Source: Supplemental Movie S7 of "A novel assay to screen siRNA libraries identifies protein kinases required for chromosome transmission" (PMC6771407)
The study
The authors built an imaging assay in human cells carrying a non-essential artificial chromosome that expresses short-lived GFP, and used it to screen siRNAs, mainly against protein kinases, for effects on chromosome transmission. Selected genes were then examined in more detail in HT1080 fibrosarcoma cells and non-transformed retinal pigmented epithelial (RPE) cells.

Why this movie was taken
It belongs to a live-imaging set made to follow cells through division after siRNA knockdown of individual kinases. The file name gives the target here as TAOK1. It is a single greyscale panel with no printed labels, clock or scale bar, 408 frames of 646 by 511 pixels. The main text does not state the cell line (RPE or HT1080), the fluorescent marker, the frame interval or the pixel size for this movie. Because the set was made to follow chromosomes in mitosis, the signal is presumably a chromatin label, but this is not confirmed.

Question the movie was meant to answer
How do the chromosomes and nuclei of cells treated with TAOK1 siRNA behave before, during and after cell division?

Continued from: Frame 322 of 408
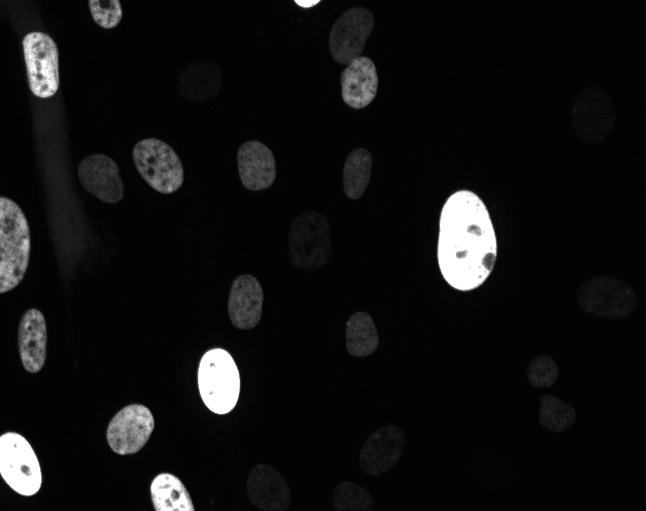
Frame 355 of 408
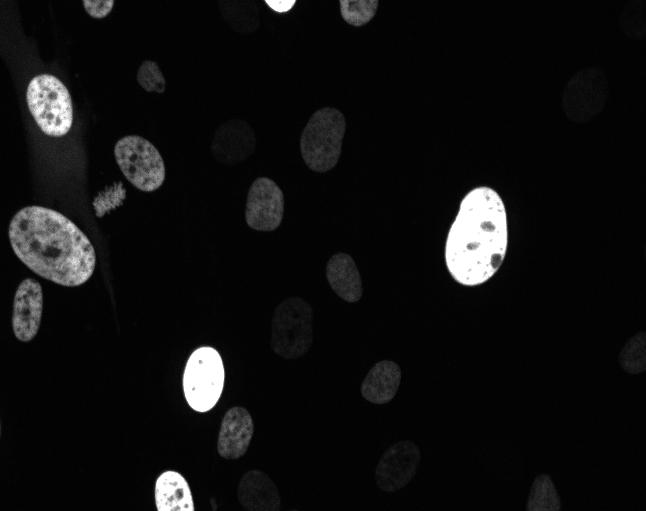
Two more cells enter mitosis, the tenth and eleventh seen here. At the upper edge, a dim nucleus becomes a ragged cluster of condensed chromosomes by frame 344 and slips out of the field by 347. It returns at 349 as a bright bar at the very edge, and by 350 one compact chromosome set lies alone inside the field, so its sisters had parted within about six frames of the cluster. By 355 that set is a small, angular early G1 nucleus. Its sister stayed out of view, so lagging chromosomes cannot be excluded.

Beside the faint cell body, the eleventh cell's dim nucleus loses its indentation, becoming round and granular by 349–350, as in prophase. At 352 its chromosomes are individually condensed, and from 353 to 355 they form a plate bristling with arms. Its spindle thus congressed them promptly, matching earlier cells; anaphase has not begun.

The ninth cell's daughters move well apart, supporting completed cytokinesis. The strongly labelled nucleus stays within the faint body as it broadens, so it probably belongs there.

A second very large interphase nucleus comes fully into view at left, again either polyploid or flattened. The giant nucleus gains a dent in its upper margin by 349, probably envelope deformation, and remains uncondensed.

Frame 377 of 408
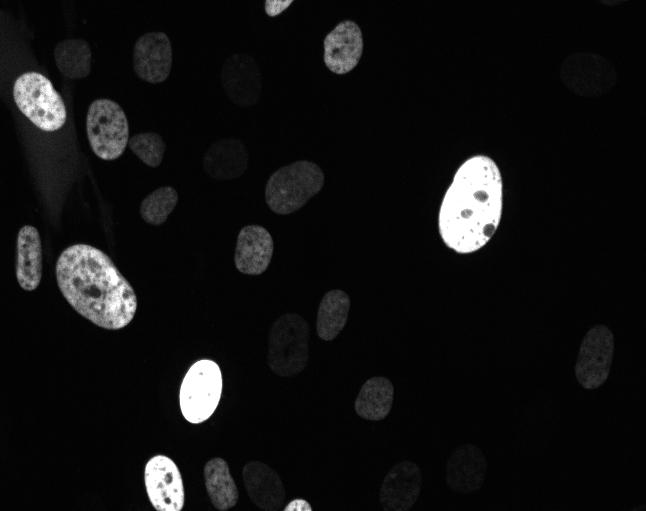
The eleventh cell has segregated its chromosomes and is rebuilding two nuclei. Its plate splits into two close parallel sets at frame 356, about four frames after the chromosomes first stood apart as condensed units, and they are compact and well separated at 357. No bridge or lagging chromosome shows in either frame. As chromatin decondenses, both daughters swell; the lower one is indented at 359–370 and then smooths. The other passes a moderately labelled neighbour and moves well away by 377, supporting completed cytokinesis.

The tenth cell's daughter remains small and angular beside that same neighbour. A larger, similarly dim nucleus entering from the upper edge might be its sister, but their separation was not seen, so a size difference cannot be read as unequal segregation.

The second large nucleus has a bright patch and crease at one end from about 358 that are still present at 377. They may be envelope folding or overlapping chromatin, perhaps from pressure by the faint cell's trailing process, which reaches the nucleus there; this is not mitotic condensation. The giant nucleus keeps its marginal dent, nucleoli and interphase texture.

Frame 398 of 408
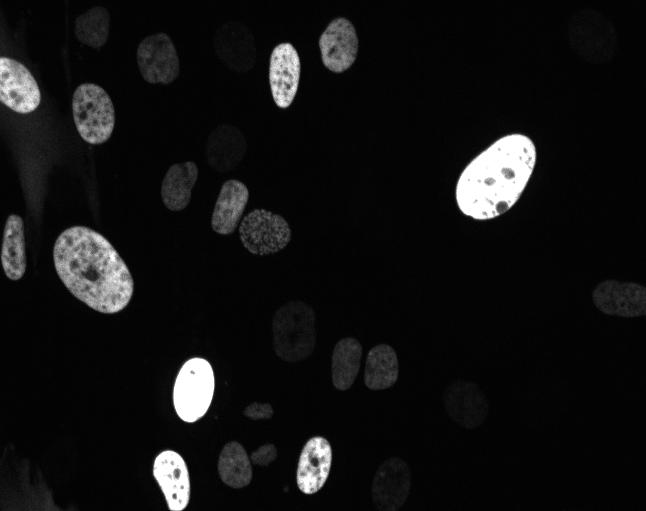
A twelfth cell has divided and a thirteenth is entering mitosis. Near the bottom, a dim nucleus is oval at frame 387 and granular by 389. Its condensed chromosomes form an open ring at 390 and a plate by 392, then two close parallel rows at 395, with thin threads between them that are gone at 396 when the sets are well apart. Those were probably trailing arms rather than a lasting bridge. Cohesin was cleaved about five frames after the ring, which again shows no checkpoint arrest. I see no lagging chromosome at 398, though the label is dim.

The central dim nucleus is indented at 395, then round and coarsely granular by 398. Chromatin is compacting in prophase; as in the eleventh cell, the indentation is lost. Envelope breakdown is not yet evident.

A small faint body near the lower nuclei has been present since well before the twelfth cell divided, so it did not come from that division. A moderately labelled nucleus slides across it while it moves little, so it is probably detached from that nucleus. It could be a micronucleus of an overlapping cell or debris.

The second large nucleus loses its bright patch and crease, so a transient fold fits best. The giant nucleus turns, uncondensed.

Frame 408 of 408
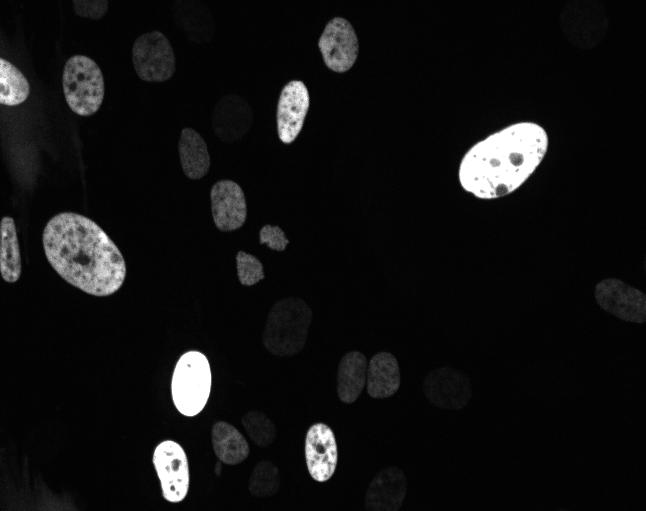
The thirteenth cell completes segregation, going from an intact prophase nucleus to two reforming daughters within ten frames. At frame 400 its condensed chromosomes are a loose, armed cluster, so the envelope has broken down; at 401 they form an irregular plate, which is steeper by 403, probably because the spindle turned. At 404 the sisters are just parting, and by 405 they are compact, well-separated sets, so cohesin was cleaved about four frames after the cluster. One broadens first at 406, and both are lobed and dimmer at 408 as chromatin decondenses. I see no lasting bridge or lagging chromosome.

The twelfth cell's daughters swell into smoother, rounded nuclei. The small body beside their interphase neighbour at 408 is probably the one seen earlier, emerging as that nucleus moves off it, which argues against a bleb; its origin is unclear. A nearby indented nucleus smooths without condensing, so losing an indentation does not itself signal prophase.

The giant nucleus never entered mitosis. Of thirteen cells that did, eleven visibly separated their chromosomes promptly, and two at the upper edge divided largely out of view. Nothing here shows arrest or gross missegregation, and the pace resembles the negative-control movie, but with few cells and unconfirmed knockdown, subtle TAOK1 effects remain possible.

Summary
These adherent human cells divide by compacting their replicated chromatin, dismantling the nuclear envelope, gathering chromosomes onto an unseen spindle and parting the sisters once APC/C is activated and cohesin is cleaved. Only a presumed chromatin label reports this, so spindle and checkpoint activity are inferred. All nuclei were in interphase at frame 1. Thirteen cells then entered mitosis. Five separated their chromosomes at frames 35, 73, 89, 98 and 108. No condensed cluster was seen from then until 233, while interphase cells migrated, turned and met. Eight more followed, with separation at 240, 272, 307, about 349, 356, 395 and 404; one, at the upper edge near 268, parted out of view. From first condensed ring or cluster to separated sets took four to seven frames; real time is unknown. Daughter nuclei began small and lobed, then swelled over some 10–25 frames, as expected when chromatin decondenses and import resumes. Two very large nuclei stayed in interphase while in view, one of them throughout.

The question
The movie answers partly. Before division, nuclei became granular and kept their outline; during it, chromosomes formed a ring or cluster, congressed into plates (33, 237, 269, 355) and separated in all eleven cells that could be followed. Two cells at the upper edge were largely out of view. Afterward, daughters enlarged and mostly smoothed, some after a passing dent or pocket (50, 133, 280–302). I saw no prolonged arrest, lasting bridge, lagging chromosome or division-derived micronucleus; a trailing arm (35) and threads (395) were each gone within one frame. The negative-control companion movie behaves alike: three well-sampled cells took five to six frames, and one partly at the edge about ten. In HeLa cells, TAO1 depletion slightly delayed anaphase and raised missegregation to about 22% from 4% (PMC4077056). Eleven cells, dim label, a single plane and unmeasured knockdown cannot exclude an effect of that size.

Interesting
1. The giant nucleus, about two and a half times the usual area, never divides and brightens by at least a quarter by 230, after which much of its signal saturates. It may be a polyploid, arrested cell accumulating stable label, but strongly labelled nuclei also brighten in the control, so this is not specific to TAOK1 loss. Measure DNA content, p21 and EdU incorporation, with unsaturated, calibrated z-stacks.

2. Divisions fall into two groups, separated by about 125 frames. The control shows no clear mitosis for about its first 190 frames, so quiet stretches arise without TAOK1 siRNA; chance, partial synchrony or handling stress could explain both. Track many cells with a FUCCI reporter in control and TAOK1 siRNA, varying illumination.

3. Interphase nuclei dent, fold and recover, and a few carry knobs (262) or lie near small bodies (45, 384, 408). Folds are probably mechanical; the bodies could be micronuclei or debris of unknown origin. Indented nuclei also occur in the control, so I doubt a TAOK1 link. Image lamin and centromere markers in three dimensions, perturb actomyosin or microtubules, and attempt rescue with siRNA-resistant TAOK1.

